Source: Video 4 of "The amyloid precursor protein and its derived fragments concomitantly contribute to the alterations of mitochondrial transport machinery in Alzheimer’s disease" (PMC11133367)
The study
The authors ask whether the amyloid precursor protein (APP) and the fragments cut from it affect the machinery that moves mitochondria along microtubules, using cell lines, mouse models and human brain samples.

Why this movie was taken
Mitochondrial movement was filmed in mouse embryonic fibroblasts (MEFs), whose flat mitochondrial network is easier to follow than that of neuroblastoma cells. The supplement describes two comparisons: APP wild type versus APP knockout, and presenilin wild type versus presenilin 1 and 2 double knockout (PSDKO; presenilins are part of γ-secretase, which cuts APP fragments). Four files were supplied for these; by file order this one is probably a PSDKO cell, but no label in the frames confirms it. Single panel; red is taken to be the mitochondria, with the marker not named for these cells. 18 frames; time interval not stated. Scale bar 5 µm.

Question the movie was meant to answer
How much do mitochondria move in this cell, for comparison with MEFs of the matching genotype?

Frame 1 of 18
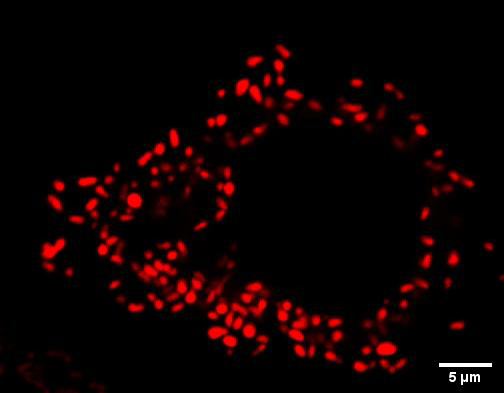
This fibroblast distributes its mitochondria along microtubules: Miro on the outer membrane and TRAK adaptors link them to kinesin-1, which generally carries them outward, and to dynein, which brings them back toward the centrosome, while tethers to ER and actin hold many in place. Fission by Drp1 and fusion by mitofusins and OPA1 set their length. Without presenilins γ-secretase cannot cut APP's C-terminal fragments, so these build up; the experiment asks whether that alters transport, if this is indeed a PSDKO cell.

Here the mitochondria are separate short rods and spheres, mostly about 0.5–2 µm long, whereas the fibroblasts in the study's three other movies hold long, partly branched tubules. Fission therefore probably outweighs fusion in this cell. Blocking γ-secretase fragments mitochondria in APP-overexpressing neuroblastoma cells (PMC7785558), so a presenilin effect is plausible, but stress or swelling could also round them, as in the large sphere in the close-up. They encircle a mitochondria-free area about 17 µm wide, almost certainly the nucleus, and crowd along one side of it, with few lying farther out. A smaller, sparsely filled area beside the nucleus may hold the Golgi and centrosome, but nothing here labels them. Small, separate mitochondria could be easy cargo, yet fragmentation does not imply movement, and one frame cannot show which are attached to working motors.

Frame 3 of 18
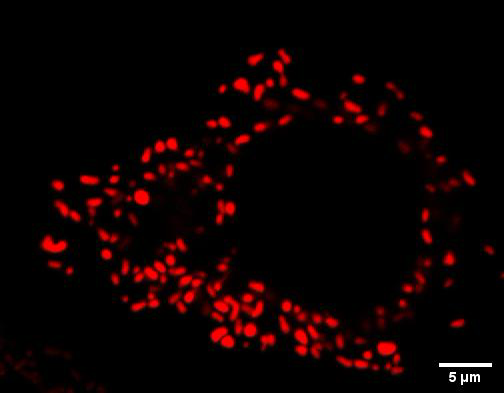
The mitochondria mostly jostle in place: nearly all that can be followed shift by less than about 1 µm and many rotate, but none makes a clear long run toward the periphery or nucleus. Neighbours move in different directions while the nuclear border holds still, so this is not whole-cell drift. Short, uncoordinated shifts probably combine cytoplasmic agitation with brief motor pulls checked by opposing motors or tethers to ER and actin. The large sphere fits this, stepping about 0.7 µm toward the nucleus and then nearly stalling. The isolated mitochondria beyond the far side of the nucleus barely move, suggesting they are anchored or lack engaged motors.

At the opposite edge of the cell, two rods draw together until they lie almost end to end, still distinct, so this is contact at most, not fusion. Beside them a bent cluster reshapes into a U. Fainter mitochondria that come and go are probably moving through the focal plane. With an unknown interval, fast runs could be missed.

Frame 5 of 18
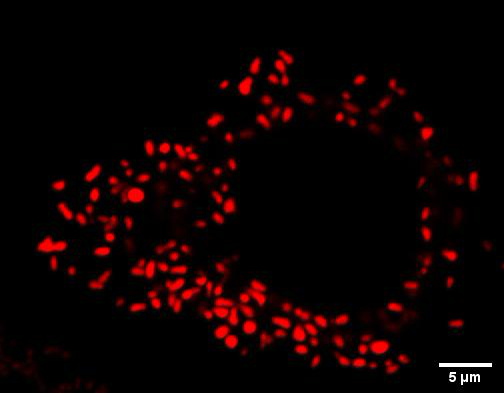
Transport is not absent here: two mitochondria on the side of the cell beyond the sparse area travel about 2 µm away from the nucleus, the first convincing run so far. They keep their direction across both steps, cover more ground in the second, and stay side by side as a V. That probably reflects kinesin-1 pulling along one microtubule bundle, or two tethered organelles moving as one load, though identities rest on closely matched shapes.

Elsewhere mitochondria still pivot and shift by under 1 µm, and those beyond the far side of the nucleus mostly stay put. The large sphere backs away from the nucleus by about 0.6 µm, undoing most of its earlier step, as expected if opposing motors or an elastic tether hold it. The two rods that had met end to end part slightly, supporting contact without fusion. A pair above the sparse area now appears as one body, which could be fusion or overlap.

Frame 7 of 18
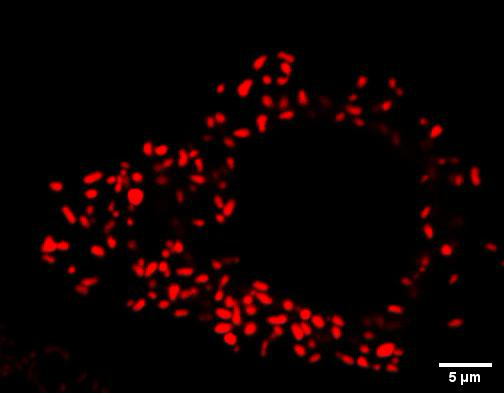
The two mitochondria that began running outward keep going, travelling about 1.3 µm farther from the nucleus in two similar steps and bringing their total to roughly 3 µm. A directed run over four successive intervals supports motor-driven transport, probably by kinesin-1, over random agitation. They swing from a V to lie more nearly parallel yet stay together, as expected for a shared track or a physical link.

At the opposite end of the cell, a small mitochondrion beside the largest body darts about 1.4 µm away from it along the cell margin, then returns by nearly 2 µm in the next step. It is well isolated and matches in size, so this is probably one organelle shuttling between opposing motors. The rest of the population remains mostly confined, pivoting and shifting by under 1 µm. The large sphere now barely moves, so its earlier back-and-forth has not become transport. Beyond the far side of the nucleus most mitochondria still hold position, though one near the nuclear edge edges outward by about 0.8 µm.

The single body above the sparse area resolves into two, making overlap or brief contact likelier than lasting fusion; fission after a brief fusion cannot be excluded without a matrix-mixing marker.

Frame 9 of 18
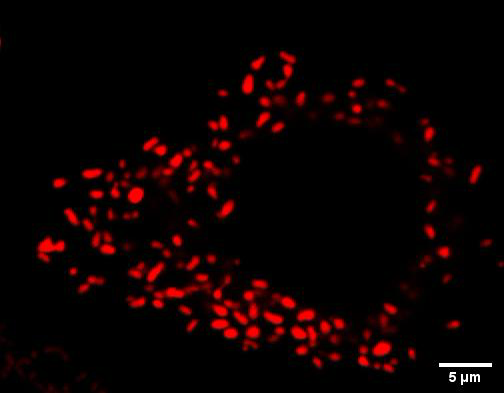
The outward run has stopped: the mitochondrial pair beyond the sparse area makes no further net progress and opens from nearly parallel to almost end to end, one member swinging back toward the nucleus by about 0.6 µm. Probably kinesin-1 detached or dynein engaged, or a tether caught one end. Transport here is thus bounded, a few micrometres between pauses.

Elsewhere a stout rod outside the sparse area creeps about 1 µm toward the nucleus in two same-direction steps, and at the opposite end of the cell the small mitochondrion beside the largest body steps about 1 µm away from it again, mostly in the second interval and along the cell margin rather than straight outward. Both directions of transport probably operate, but only in short bouts.

In the crowd below the sparse area, one large mitochondrion turns nearly 90° in place and lines up with neighbours in a chain, perhaps along a shared microtubule. Nearby, two bodies become one rod about 2 µm long, either fusion or overlap. The large sphere and most mitochondria beyond the nucleus stay put, supporting anchoring.

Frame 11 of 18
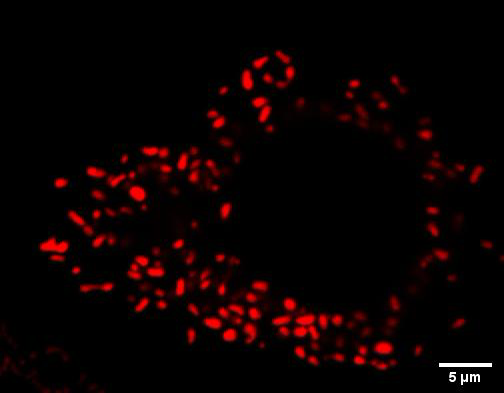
One mitochondrion now makes the longest trip so far: the stout rod that had begun creeping inward beside the sparse area runs about 2.3 µm toward the nucleus side in one step and about 1.2 µm farther in the next, bringing it roughly 3 µm nearer the nucleus in this interval. Its size stays nearly the same and its direction continues the earlier creep, so it is probably one organelle and dynein the likely motor. It stops against a small cluster of mitochondria.

At the cell edge, the pair that ran outward earlier straightens through an arch into a dumbbell about 3 µm long, its two bodies moving from about 1.3 to 2.1 µm apart with a thin bridge between them. The bridge shows only after they met end to end, so they may have fused there, or an existing tether may have been stretched; a tether would also explain their joint travel. The ends are probably being pulled apart by motors or by a motor against an anchor. In other cells KIF5B draws thin tubules out of mitochondria (PMC7478960). The narrow waist could also precede fission, but no separation occurs.

In the crowd, the large mitochondrion that had joined a chain swings back steeply and the chain disperses, so that alignment was transient. The fused-looking rod turns in place and looks shorter, weakening the case for fusion. The large sphere and the mitochondria beyond the nucleus remain largely confined.

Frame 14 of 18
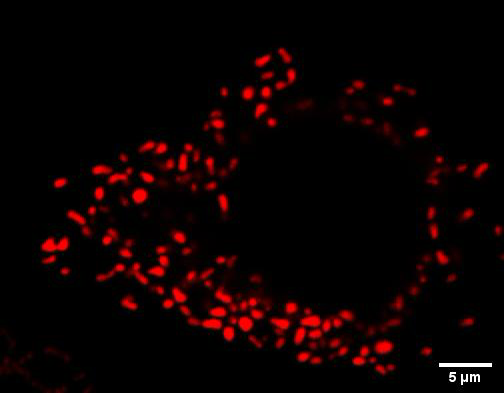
The dumbbell reverses course: it travels about 1.9 µm inward over three same-direction steps, the middle one fastest, giving back much of its outward run. Dynein probably now outcompetes kinesin-1 on the same organelle. The nuclear-facing end leads and the rear follows at nearly constant spacing, so the thin bridge seems to carry load. It has lasted three intervals without breaking, which weakens the idea of imminent fission. The leading end now nearly touches a neighbouring rod, possibly just contact.

Close by, traffic goes the other way: the stout rod that had just run inward leaves the adjoining cluster and moves about 1.7 µm back toward the cell edge, so it too reverses, and a small rod nearer the edge creeps about 0.8 µm outward. Direction is therefore set organelle by organelle, not by bulk flow. Also at the edge, the large bent body narrows at its middle into two lobes that stay in contact, a constriction without separation.

The large sphere dims and recovers with little sideways shift. Its neighbours dim and recover at almost the same time, so this part of the cell probably slipped out of the focal plane, rather than one organelle depolarising. Most mitochondria beyond the nucleus remain confined, though a small outlying one appears to jump about 1.4 µm in the last step.

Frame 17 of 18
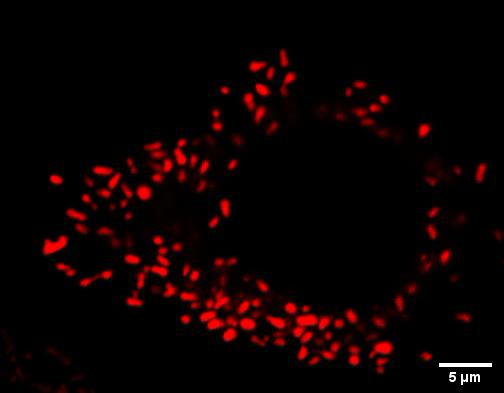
Transport remains reversible: the dumbbell swings slightly, then runs about 1.5 µm back toward the cell edge, giving back most of its inward trip. Kinesin-1 has probably regained the upper hand over dynein. The outer end now leads, sliding farthest in the middle step while the rear follows, and the bridge stretches slightly but holds, again suggesting a load-bearing link.

At the cell edge, the two lobes that had narrowed apart lose their waist and form one bent body about 2.3 µm long. They were just as continuous early on and never fully separated, so this is better read as one constricted mitochondrion relaxing, or as two that stay pressed together, than as new fusion. A fission attempt that did not finish is possible, but nothing here reports Drp1. Just below, a small rod moves about 1.4 µm inward and meets another end to end, having crept the other way before.

Beside the nucleus, a small body brightens at a rod's tip and separates from it. This could be fission, since the rod shortens for one step, but the rod then regains its length while the body brightens further, and a fainter body had already shown there. A neighbour rising into focus is therefore likelier. The large sphere shifts only about 0.5 µm, and most mitochondria beyond the nucleus stay confined.

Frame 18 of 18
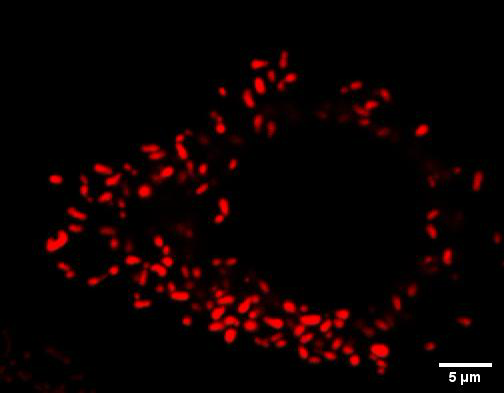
The linked mitochondria reverse yet again, both ends of the dumbbell shifting about 0.75 µm inward, so this pair keeps switching direction without settling, probably through dynein and kinesin-1 on one load. Their spacing barely changes, but the bridge fades beside the inner end. It faded almost as far at the same spot twice before and recovered, so thinning or tilting out of focus is likelier than the start of fission, and the movie ends without separation.

At the cell edge, the bent mitochondrion moves and curls as one body, which fits a single organelle that had briefly constricted. Beside the nucleus, the small body returns to the rod's tip, making a passing neighbour likelier than a fission product.

The large sphere holds still. Most mitochondria beyond the nucleus shift little, though one outlying rod moves nearly 1 µm, so confinement there is not absolute. Overall, this cell keeps transport working in short, reversible bouts by a minority. From frame to frame its mitochondria nevertheless move more than those in the study's three other movies; if the frame intervals match, movement here is raised rather than reduced, though single cells and the very different mitochondrial shapes limit that comparison.

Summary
Fibroblasts generally distribute mitochondria using kinesin-1, dynein and tethers, while fission and fusion set their length. Here the mitochondria stay short rods and spheres, crowded along one side of the presumed nucleus, through all 18 frames. Most pivot or shift by less than 1 µm between observations, probably reflecting tethering, cytoplasmic agitation and brief motor pulls. A minority make directed runs. A pair travels about 3 µm outward by frame 7, pauses by frame 9, then stretches into a dumbbell with a thin bridge by frame 11. The dumbbell moves inward by frame 14, outward by frame 17 and inward again in frame 18, consistent with opposing motors sharing one load. A stout rod creeps inward by frame 9, runs about 3 µm nearer the nucleus by frame 11, then reverses by frame 14. The large sphere is confined from step to step, yet lies about 0.9 µm nearer the nucleus at the end. A large body at the cell edge constricts into two lobes at frames 12–15 and loses its waist by frame 16, without clear fission or fusion.

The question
The movie answers this partly. Most mitochondria in this cell stay local, while a few make runs of roughly 1.5–3 µm in either direction, with pauses and reversals. Frames 3–7 best show outward transport, frames 9–11 the inward run, and frames 11–18 the reversals. Runs of both directions in the same region argue against bulk flow. In the study's other three movies the network changes less per frame: well under 1% of bright mitochondrial area lies more than 0.4 µm from where mitochondria were one frame before, against about 5% here. Compact mitochondria also step farther here (median about 0.27 µm against 0.13–0.18 µm). If the frame interval is the same, this cell is the most mobile of the four, but small separate mitochondria also shift more easily than tubules. Speed cannot be calculated without the interval, and crowding and focal changes make some identities uncertain. The PSDKO genotype is inferred from file order, and one cell per file cannot establish a genotype effect.

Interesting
1. The dumbbell's ends travel together across a thin bridge through repeated reversals. This could be a stretched mitochondrion under opposing motor forces, possibly formed by end-to-end fusion around frames 9–10, or two tethered organelles. I am moderately confident of a link and unsure of its type. Photoactivating matrix GFP in one end would test continuity; adding microtubule and Drp1 markers would test for tracks and stalled fission.

2. The mitochondria remain short and rounded, while the fibroblasts in the other three movies hold long tubules and a dim neighbouring cell here seems to hold thinner ones. γ-secretase inhibition fragments mitochondria in APP-overexpressing neuroblastoma cells (PMC7785558), so loss of presenilin could be the cause; phototoxicity or high marker expression could also explain it. The difference in shape is clear; its cause is not, and the neighbour, if it has the same genotype, suggests the rounding may be particular to this cell. Z-stacks of many cells, membrane-potential dyes, lower marker levels and presenilin re-expression would separate these causes.

3. Mitochondria crowd one side of the nucleus, while outlying ones across it mostly hold position. Microtubule layout or regional anchoring could cause this. The asymmetry is clear in this plane, but its cause is a guess. Imaging microtubules, centrosome and ER, then depolymerising microtubules or actin, would test it.

